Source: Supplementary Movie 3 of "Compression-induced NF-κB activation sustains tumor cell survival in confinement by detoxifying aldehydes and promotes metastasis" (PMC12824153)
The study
The authors ask how human lung cancer cells cope with narrow spaces such as capillaries, and test what the aldehyde-detoxifying enzyme ALDH1B1 does there, using cultured cells, mice and patient tissue.

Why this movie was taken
It is one of four movies of cells in PDMS microchannels (two cell lines, each with control or ALDH1B1-targeting shRNA). This one shows the control: H1299 lung cancer cells carrying a non-targeting shRNA (shNT). The cells express EGFP (green). DAPI (blue) was added before loading; a cell that turns DAPI-positive has lost membrane integrity and is counted as dead. The grey background shows the channels, the nearly parallel lines crossing the single panel. Channels are 10 µm high with constrictions 8 µm wide. Cells were put in the channel inlet and left to load for 24 h, then imaged every 30 min for over 48 h according to the methods. No clock or scale bar is visible in the two frames supplied; the exact span of this file is not stated.

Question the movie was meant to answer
How do control H1299 cells move in the narrow channels, and do they stay alive or die there over time?

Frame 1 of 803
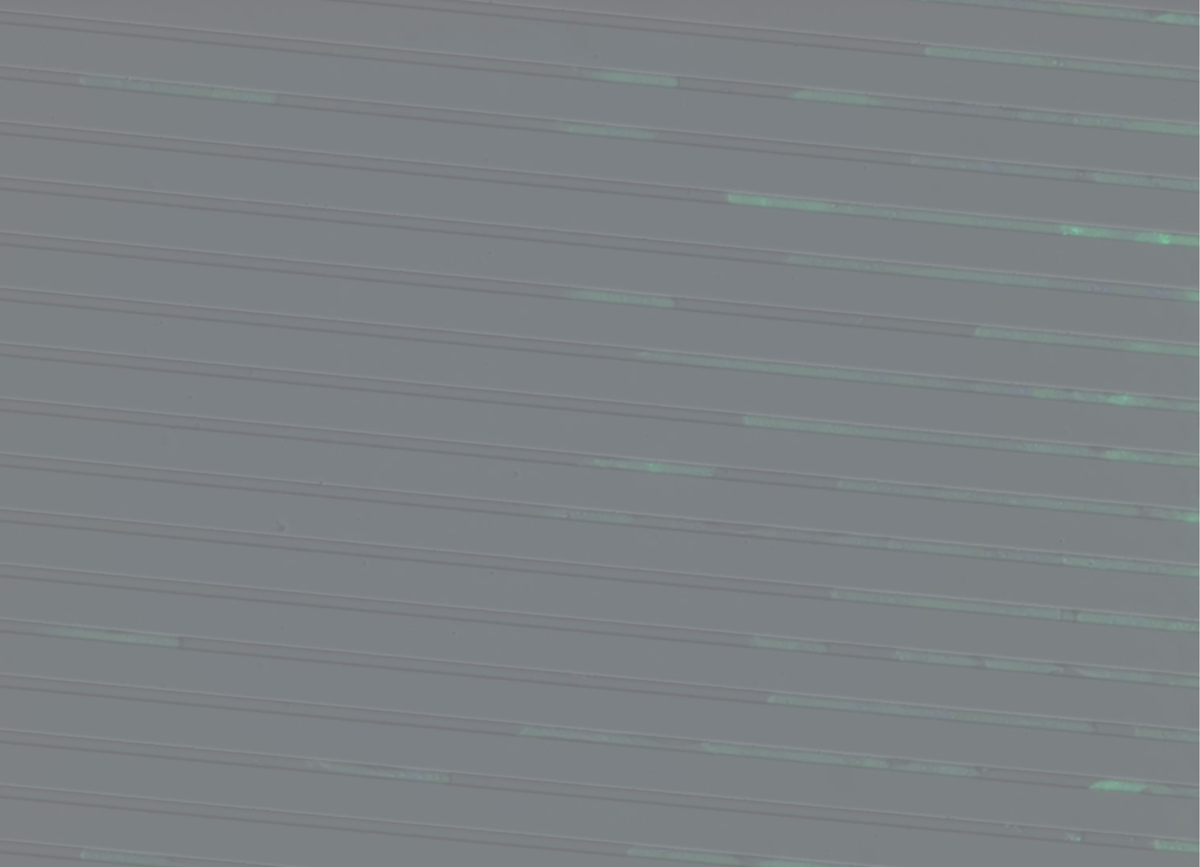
H1299 lung cancer cells have already entered the channels and have been moulded by them into long plugs that span the wall-to-wall width, much as a tumour cell would be squeezed in a capillary. EGFP fills the cytosol and so outlines each body. To advance in such a space, a cell generally combines actin-driven extension at the front, actomyosin contraction at the rear and friction against the walls, while deforming its nucleus, the stiffest large part. Confinement can stress the membrane, nucleus and metabolism; these shNT cells keep their ALDH1B1, so they set the baseline for how well aldehyde-detoxifying cells move and survive.

After loading, the cells form near-continuous trains toward one end, probably the inlet side, while a few solitary cells lie far ahead in otherwise empty channels. Some have one blunt and one tapering end, which suggests polarity, but one frame cannot give direction or speed. Most cells retain EGFP and none has a strongly DAPI-positive nucleus, as expected if their membranes are intact. Faint DAPI patches of about nuclear size lie within the trains where EGFP is weak. They may be nuclei of living cells that took up a little dye, or of compromised cells, but they are too dim to count as deaths. Uneven EGFP probably reflects differences in expression and cell thickness.

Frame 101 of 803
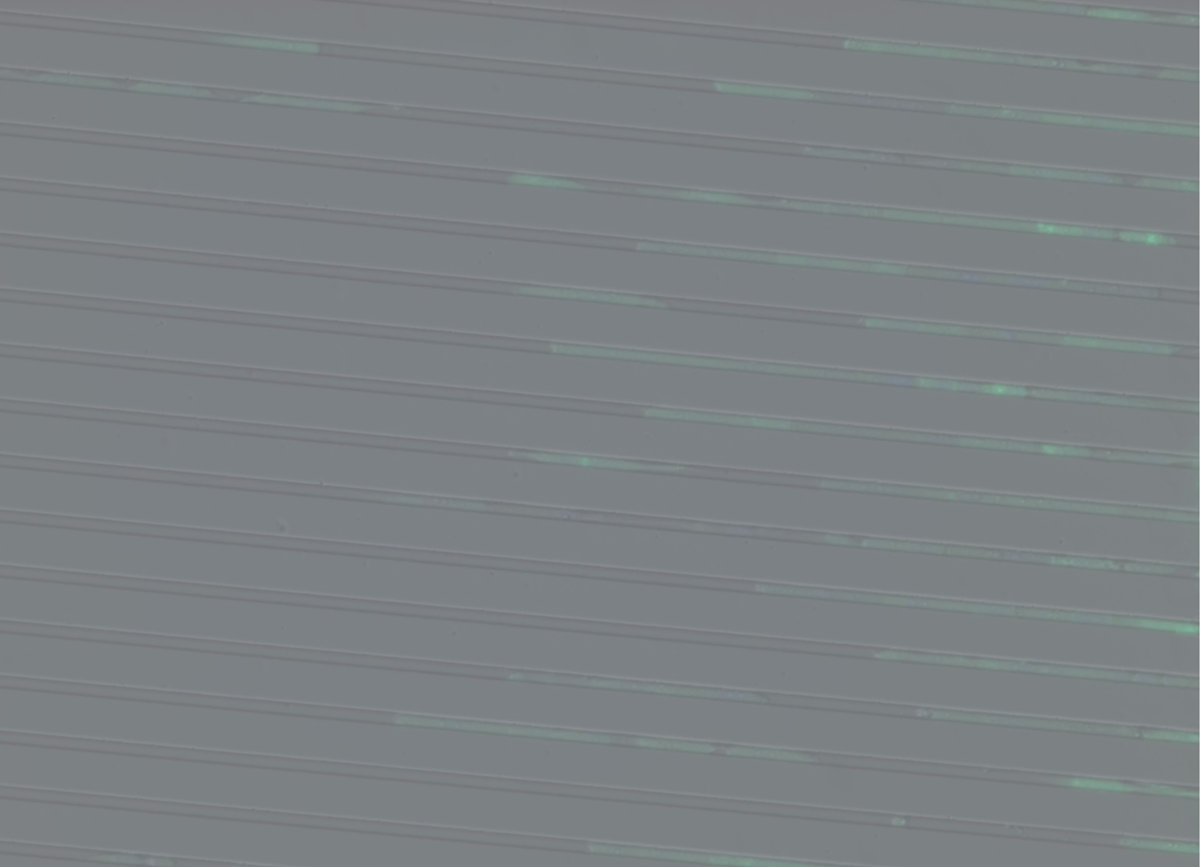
The H1299 cells are migrating persistently away from the crowded end, so the direction left open earlier is now clear. Most train fronts advance by roughly a cell length or less. Several solitary cells run far ahead through empty channels; the fastest crosses about two-thirds of the field and leaves it, and at least two others leave too. Two other solitary cells barely move, so having free space in front is not enough to set speed. Differences in polarity, wall grip or contractility probably contribute.

In one train, the lead cell pulls away from its followers and opens a gap, which shows that it moves under its own power and that its contacts with them are loose. This argues against flow or pushing from behind as the only driver.

Most cells keep their EGFP while moving, as expected if their membranes are intact. Faint, nucleus-sized DAPI patches move outward too, both within trains and in a sparsely filled channel with no crowd behind them, at speeds typical of their neighbours. They are therefore more likely the weakly stained nuclei of living, EGFP-poor cells than corpses being carried. No death is clear.

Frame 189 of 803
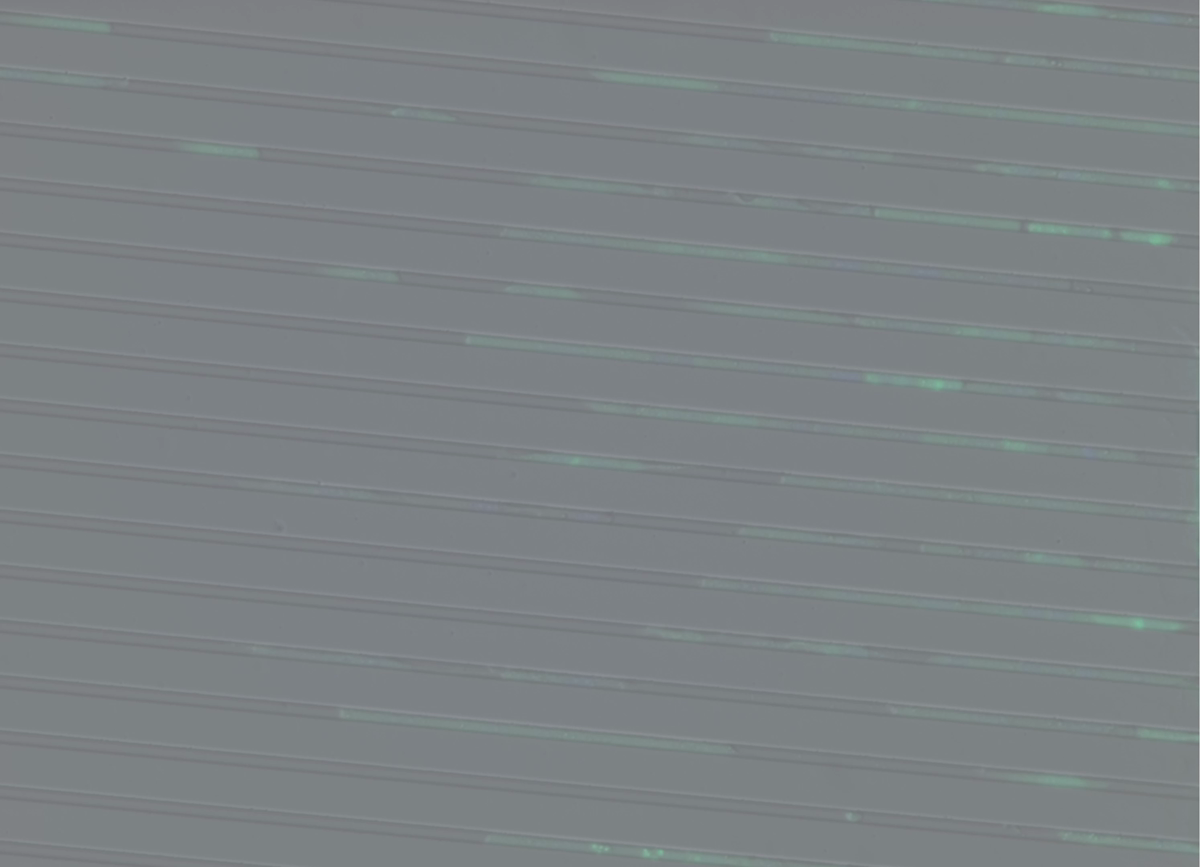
Several H1299 cells divide inside the channels, so confinement in these control cells does not block proliferation. In one channel, a solitary, elongated cell shortens, then is replaced by two EGFP-positive cells each about half its length, which move apart while the leading one migrates onward. In another, the faint DAPI nucleus first sharpens into a narrow band across the cell, as condensed mitotic chromatin would, and then two shorter cells appear, each with its own nucleus. This rules out a mere separation of two touching cells there. At least one further split looks similar.

Migration continues mostly away from the crowded end, with a few solitary cells outrunning the trains. The trailing daughter of one pair instead moves back toward the inlet side, so direction is not imposed on every cell; daughters probably re-establish polarity after division. Its sister moves outward until it touches the cell ahead. One solitary cell still hardly moves, yet keeps its EGFP, suggesting it is intact.

Faint nucleus-sized DAPI patches travel with their trains, and others move on their own in a sparsely occupied channel. This fits living cells with weak EGFP and a little dye uptake better than deaths.

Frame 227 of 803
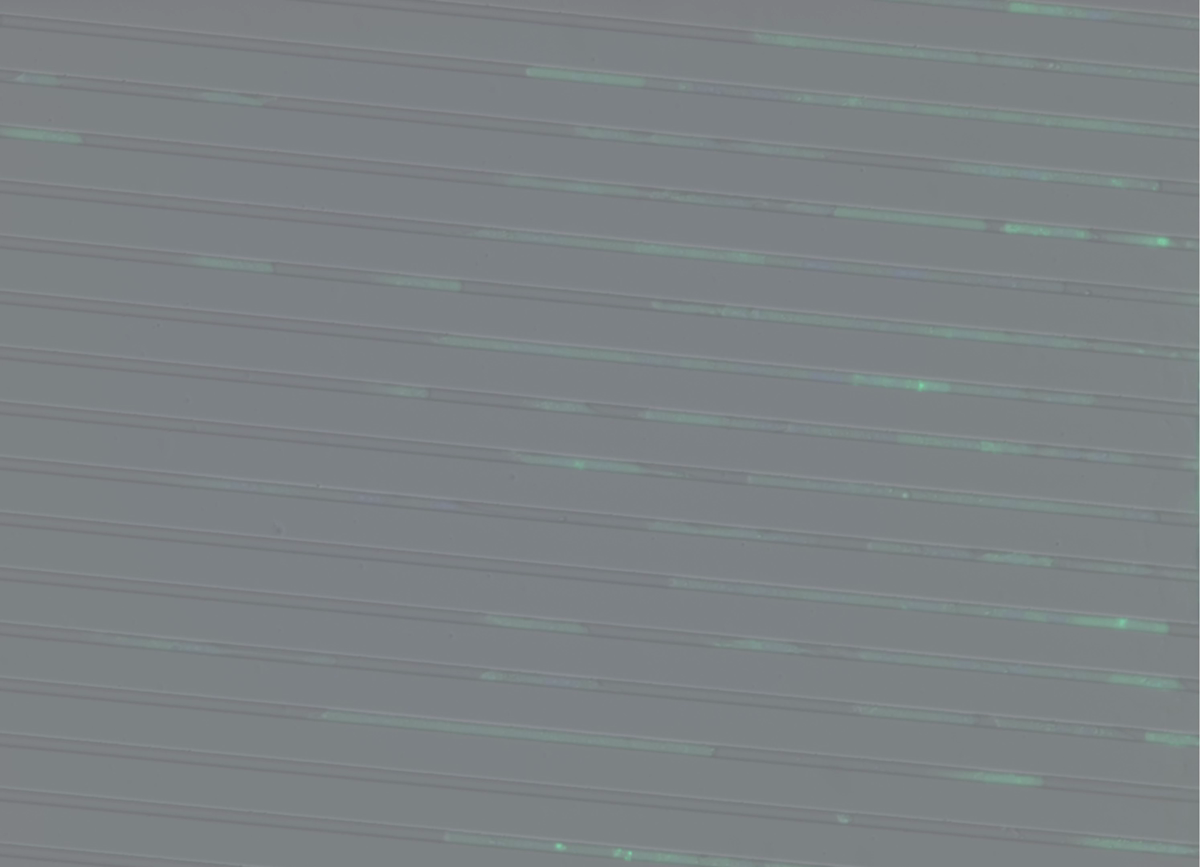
The H1299 cells keep migrating away from the crowded end, and the trains are breaking up as their leaders go faster than the cells behind. In one train the leader detaches and surges ahead late in the interval, and the cell behind it also separates. Solitary cells with open channel ahead move one to two cell lengths, while the fronts of long trains barely advance. One solitary cell with free space still stays put.

The reversed daughter noted earlier backs all the way to the oncoming train and settles at its front, where contact probably stops it. Its sister had moved outward until it touched the cell ahead; it now leaves that cell and travels back toward the inlet, while the other stays near the edge. Touching a neighbour can therefore flip polarity as division can, a behaviour known as contact inhibition of locomotion in other one-dimensional assays (PMC3773336).

Faint DAPI patches in a sparsely occupied channel advance with no crowd evident to push them. They are probably nuclei of living, EGFP-poor cells with slight dye uptake. No death is clear.

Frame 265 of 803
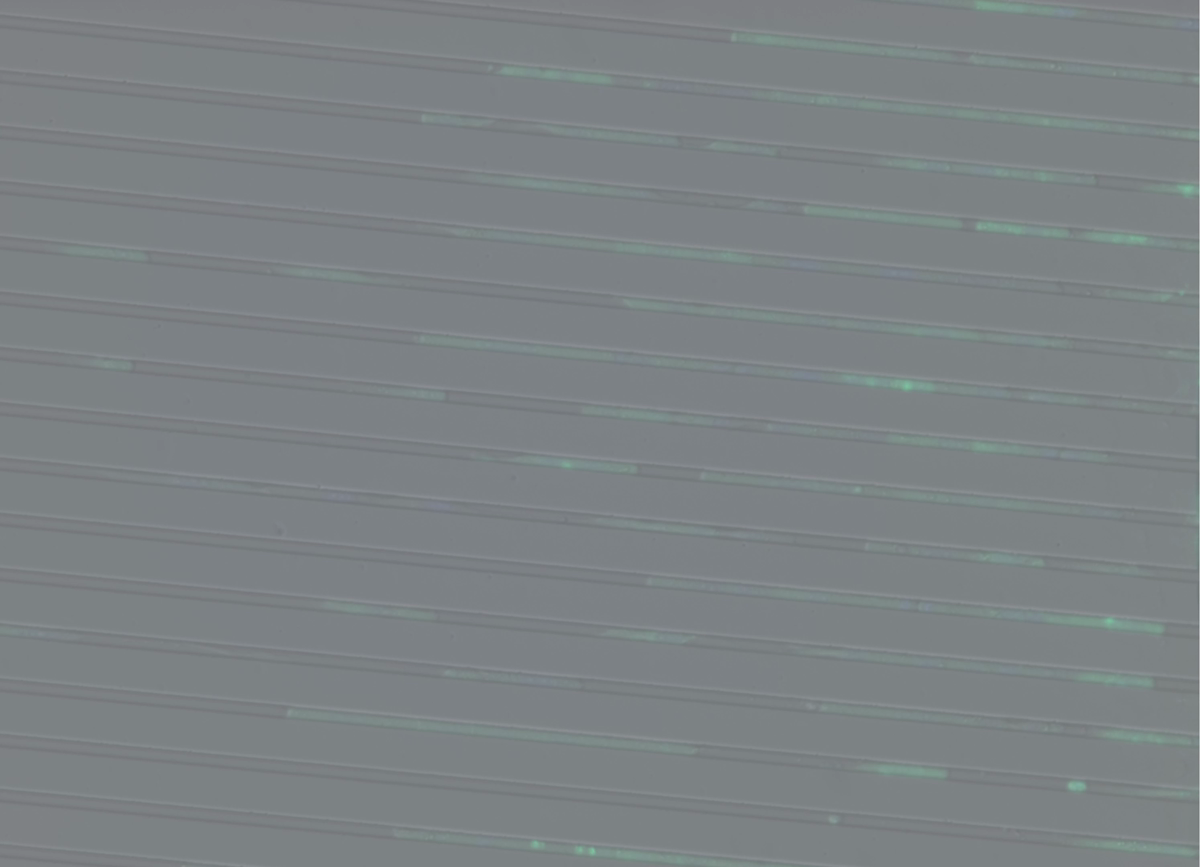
The H1299 cells keep crawling away from the inlet side, and most trains that have begun to break up spread further. In the clearest one, the short leader runs several of its own lengths, the second cell covers about half that distance and the third much less. Cells ahead have free channel in front of them, but the solitary cell that has hardly moved still shows that space alone does not produce movement. Two cells in another channel advance in tandem, keeping their gap, so neither is pushing the other.

The cell that turned back after touching its neighbour continues inletward and nearly reaches the oncoming train, while that neighbour leaves the field outward. Such sustained opposite travel suggests stable front-rear polarity in each cell rather than an imposed channel flow.

A compact, EGFP-bright body also enters from the inlet side; it may be a small contracted cell or a fragment. Faint DAPI patches still move with their cells, and most cells keep EGFP, so no death is clear.

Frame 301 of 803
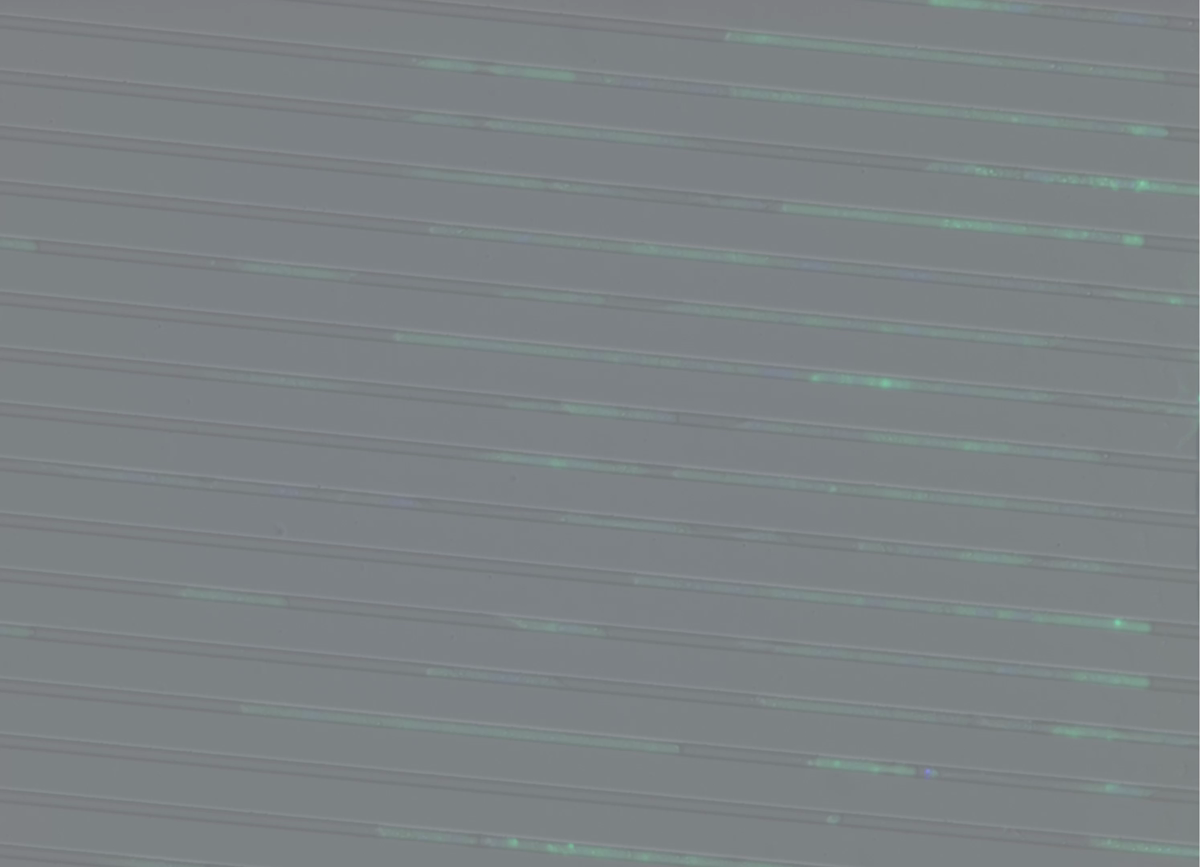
One compact H1299 cell now dies, the first clear death in this control movie. The small EGFP-bright body that came from the inlet side moves up behind a living cell, then loses its EGFP and turns strongly DAPI-positive late in the interval. Its membrane has probably failed, letting EGFP leak out as dye reached DNA. It was thus probably a shrunken cell or a DNA-containing remnant, already failing while contracted. The cell ahead stays EGFP-positive and keeps moving. This sharp signal makes the diffuse DAPI-like patches less convincing as deaths.

Elsewhere migration continues outward. The reversed daughter appears to reach the oncoming train, then heads outward again just ahead of it, so contact may have repolarised it. Another solitary cell is replaced by two shorter EGFP-positive cells, probably a division.

Near the inlet, one train retreats as its EGFP becomes granular, and a neighbouring train turns granular yet still advances. Vesicle build-up or blebbing under stress could explain this, but neither shows clear death.

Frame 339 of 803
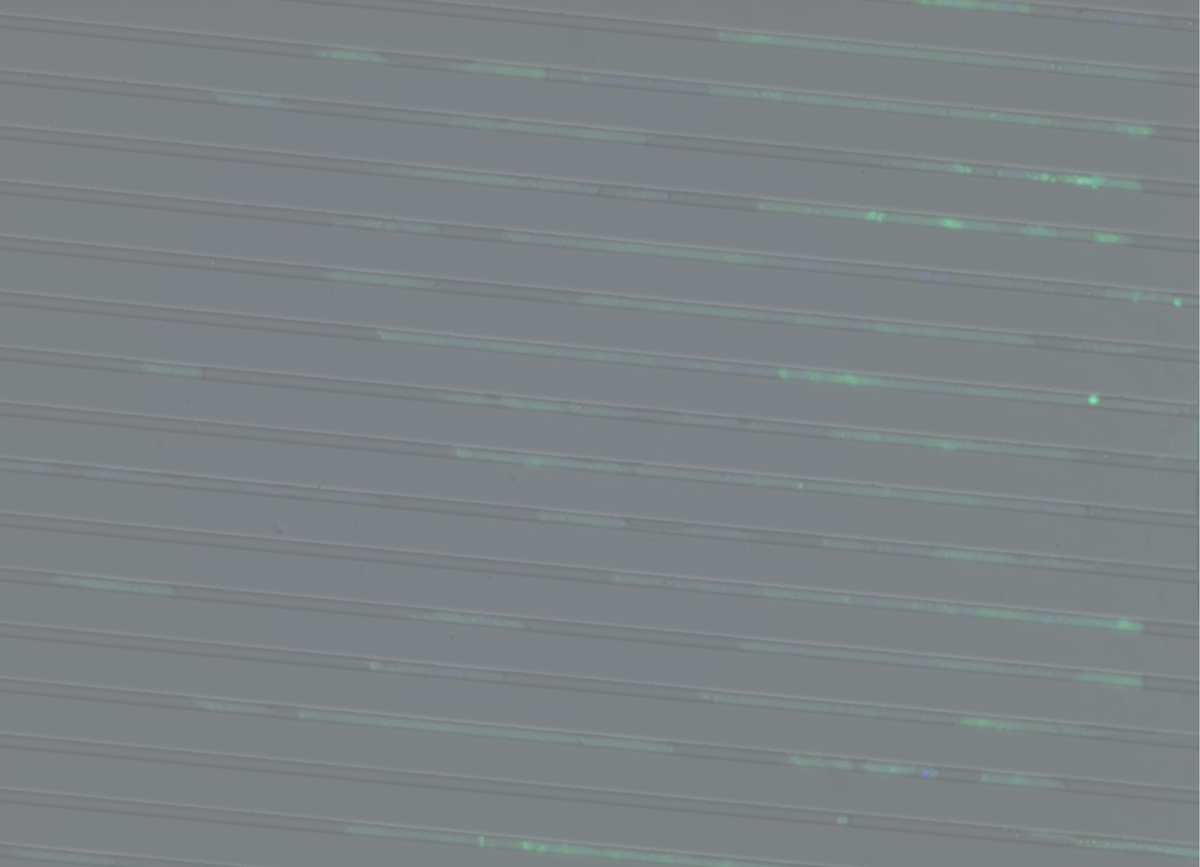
Living H1299 cells keep driving themselves outward, while the dead one does not move. The DAPI-positive remnant stays exactly where it lost its EGFP, so neither flow nor neighbours carry it. The living cell just ahead shortens, then late in the interval is replaced by two short EGFP-positive cells that separate, probably a division right beside the corpse. A living cell also closes in from behind.

Several leaders detach and outrun their followers, one speeding up as it goes, but in one channel two cells head back toward the inlet, one reaching the oncoming train.

In an EGFP-poor stretch, one faint nucleus sharpens into a compact mass and then becomes two equal, neighbouring ones. A dim cell in another channel does the same and its daughters part. This is what chromosome condensation and segregation would look like in living cells, so the faint DAPI patches are mostly their nuclei; fragmentation would give unequal, brighter pieces.

Near the inlet, the granular EGFP gathers into brighter clumps, perhaps from contraction or blebbing, without strong DAPI. Another compact EGFP-bright body enters and moves outward, resembling the one that died, but remains DAPI-negative.

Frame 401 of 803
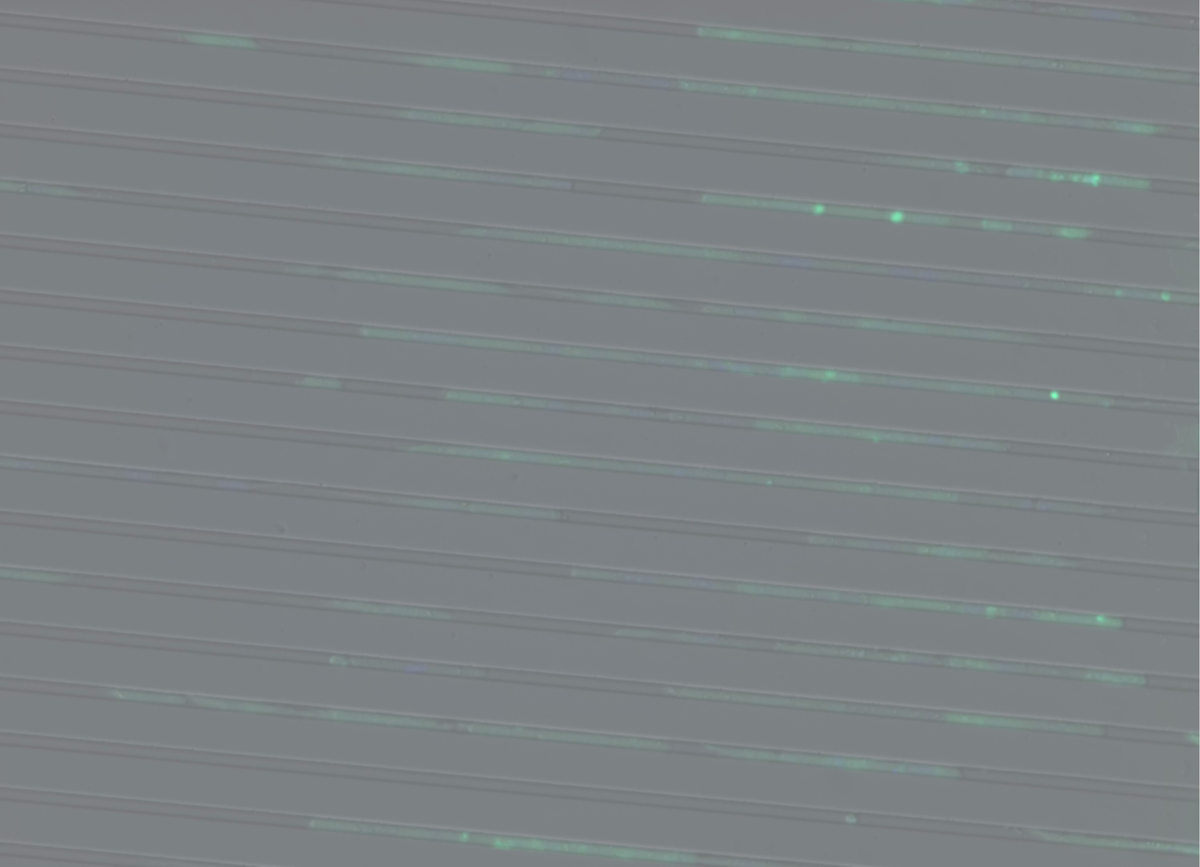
A living H1299 cell takes over the site of death. Early in the interval, the rear one of the two probable daughters just ahead of the corpse turns back toward the inlet and spreads over it. The single strong DAPI focus at once weakens and breaks into small specks along that cell's edge. The cell then turns outward again, the cell behind joins it, and the specks travel outward with them. The corpse has therefore not merely been bypassed: it is stuck to living cells or partly engulfed, which these images cannot separate. Phagocytosis of other cells by cancer cells has been described for decades (PMC6695441). The corpse does not block the channel.

Elsewhere outward migration continues. Several solitary leaders leave the field, one by accelerating, and another runs more than three cell lengths. A short leader detaches from its train.

In the granular train near the inlet, two EGFP clumps condense into round, bright bodies, yet advance at the pace of the train front, so living cells probably carry them. EGFP also turns patchy in two other inlet trains, suggesting spreading stress. The isolated compact body drifts inletward, jumps outward, then creeps on, probably moved by its neighbours. All these bodies remain DAPI-negative, so no new death is clear.

